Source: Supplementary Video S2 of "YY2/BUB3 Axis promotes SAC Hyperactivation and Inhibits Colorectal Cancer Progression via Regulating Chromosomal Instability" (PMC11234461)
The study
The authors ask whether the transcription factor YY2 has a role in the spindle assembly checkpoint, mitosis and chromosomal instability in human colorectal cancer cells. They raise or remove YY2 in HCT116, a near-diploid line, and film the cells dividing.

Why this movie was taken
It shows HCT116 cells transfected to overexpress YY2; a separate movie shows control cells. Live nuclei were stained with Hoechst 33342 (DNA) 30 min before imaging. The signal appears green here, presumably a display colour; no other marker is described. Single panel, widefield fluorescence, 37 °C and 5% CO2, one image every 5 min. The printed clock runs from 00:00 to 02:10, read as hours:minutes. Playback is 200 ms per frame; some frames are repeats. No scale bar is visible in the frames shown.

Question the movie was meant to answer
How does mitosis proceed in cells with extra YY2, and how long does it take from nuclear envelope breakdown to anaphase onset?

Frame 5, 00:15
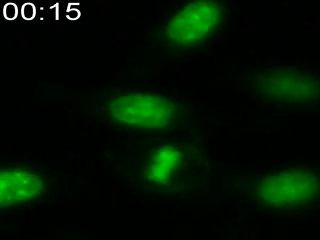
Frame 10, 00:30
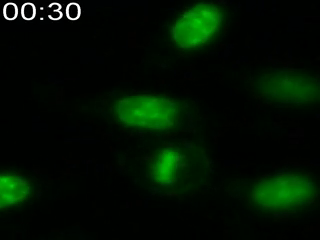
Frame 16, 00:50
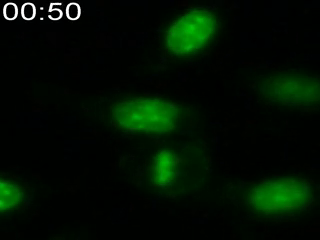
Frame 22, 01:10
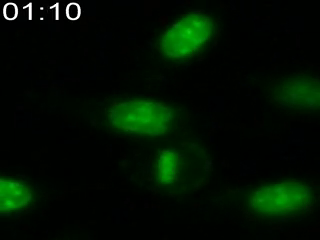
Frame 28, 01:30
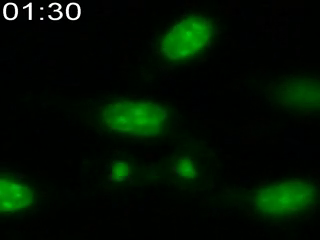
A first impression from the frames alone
Mitotic delay lies after alignment and ends in a clean, abrupt anaphase. Seen: the chromosomes go from a smooth nucleus to a bar in about 15 min, stay in one bar for at least 65 min (00:15 to 01:20), then part into two similar masses by 01:25. The earlier notes give about 35-50 min from envelope breakdown to anaphase in the companion control cells, with alignment at a similar time. Inference: extra YY2 leaves bulk chromosome capture and congression alone and slows checkpoint silencing or APC/C activation. A few low-tension kinetochores, unequal focus or light dose, or ordinary cell-to-cell spread could give the same single trace.

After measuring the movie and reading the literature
Extra-YY2 cell lines up fast, divides late
In the one cell filmed to division with extra YY2, chromosomes lined up within about 15 minutes but separated only 65-70 minutes later, a delay the paper already reports overall but does not split into stages; why this cell waited is untested.

What decides the cause could not be tested here. The movie has DNA stain only, and one YY2-overexpressing cell followed to division.

In that cell chromosomes gathered quickly and separated late. The nucleus was intact at 00:00, condensed at 00:05, and a single plate by 00:15. The plate remained one bar until 01:20; by 01:25 two near-equal masses were well apart. Envelope breakdown to anaphase took about 75-85 min, of which 65-70 min followed alignment. Plate signal fell by about a third and a distant nucleus brightened, so focus or compaction changed, but the bar is visible throughout and the timing stands.

Both unperturbed control cells (2 of 2) divided by 45-50 min, within 15-35 min of forming a plate, depending on how a plate is defined. One YY2 cell with reversine and one BUB3-depleted cell did not hold; one BUB3-overexpressing cell did. In author-chosen stills 3 of 3 YY2 cells, including this one, keep a plate at 50 min, when 7 of 7 control series have separated. Against unchanged alignment, 1 of those 3 is still disordered at 10 min while its control is aligned.

'Clean' is not established. The right-hand mass carries an inward tongue at 01:25; a control is also asymmetric, and one lagging chromosome would be missed. The paper reports about doubled bridge frequency with YY2.

The paper already contains the main result: Fig 1E shows this cell up to 50 min, Fig 1G gives 73.7 vs 53.6 min, and the text proposes checkpoint hyperactivation through BUB3, supported by slower cyclin B and securin loss and by rescue. It times only the whole interval. Nearest outside work, also in HCT116, links persistent BUB3 to a prolonged metaphase-anaphase transition (PMC6946706). Fig S9's images were not opened.

Best reading, inferred: YY2, through BUB3, prolongs APC/C inhibition after bulk alignment. A few bad attachments would look the same, and reversine would rescue both. Control cells reach about 95 min, so this trace alone may be ordinary spread. Light damage is less likely, since it is reported to slow alignment. The timing is real for one cell, the delay is published, and only a two-stage re-scoring of existing recordings would add something.

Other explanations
Percentages are for this cell; they sum with the main 45% to about 100%.
1. A few unattached or low-tension kinetochores keep a normal-strength checkpoint on inside an apparently complete plate: about 20%. For: DNA stain hides kinetochores; pcYY2 raises bridges from about 14 to 28% (Fig 4K); inward tongue at 01:25. A faint spot left of the plate recurs through the hold (about 0.7% of plate signal) but is about as bright as rim texture on the other side: not evidence for a polar chromosome, nor able to exclude one out of focus. Against: compact plate, near-equal masses.
2. Ordinary spread plus choice of cell: about 25% for this cell, under 5% for the population. For: Fig 1G overlap. Against: 73.7 vs 53.6, 72.7 vs 52.7 and 71.4 vs 52.7 min, n=60 in each set.
3. Hoechst/light damage as main cause: about 10%. For: strong light prolongs mitosis (PMC10620154); dose per movie is not reported. Against: that paper finds alignment delayed, and alignment here was fast; stated exposure 20 ms per 5 min. Untested: matched-dose controls.
4. Image artefact: excluded for the timing.

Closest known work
PMC11234461 (source, opened): same cell, same delay, same proposed mechanism; lacks only separate stage timing.
PMC6946706 (opened at passages), nearest outside paper: in HCT116, RepID loss keeps BUB3 high and prolongs metaphase-to-anaphase with envelope-breakdown timing unchanged; BUB3 overexpression delays mitotic exit. Same line, target and stage; differs in cause (BUB3 degradation, not YY2-driven transcription).
PMC3123354 (opened at passages): extra Bub3, BubR1 or Mad2 blocks metaphase-anaphase in mouse one-cell embryos; different system.
PMC10620154 (opened at passages): light prolongs mitosis, especially alignment; a rival.
PMC6485967 and PMC5917450: search openings only, not opened.
Left as new: only the stage split for YY2, seen in 1 complete cell.

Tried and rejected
Duplicate or spliced frames: duplicates only. Fading or focus as source of the hold: brightness does change (plate signal down about 36%, top nucleus brighter), but the bar is seen in every image. Polar chromosome: spot not above rim texture, not excluded out of focus. Lagging material: tongue present, but a control is also asymmetric. A second YY2-alone movie: none listed. Search for stage-resolved HCT116 timing: nothing useful. Could not be run: two-stage timing over many cells, kinetochore or cyclin B1 readout, per-cell YY2 level, matched light dose.

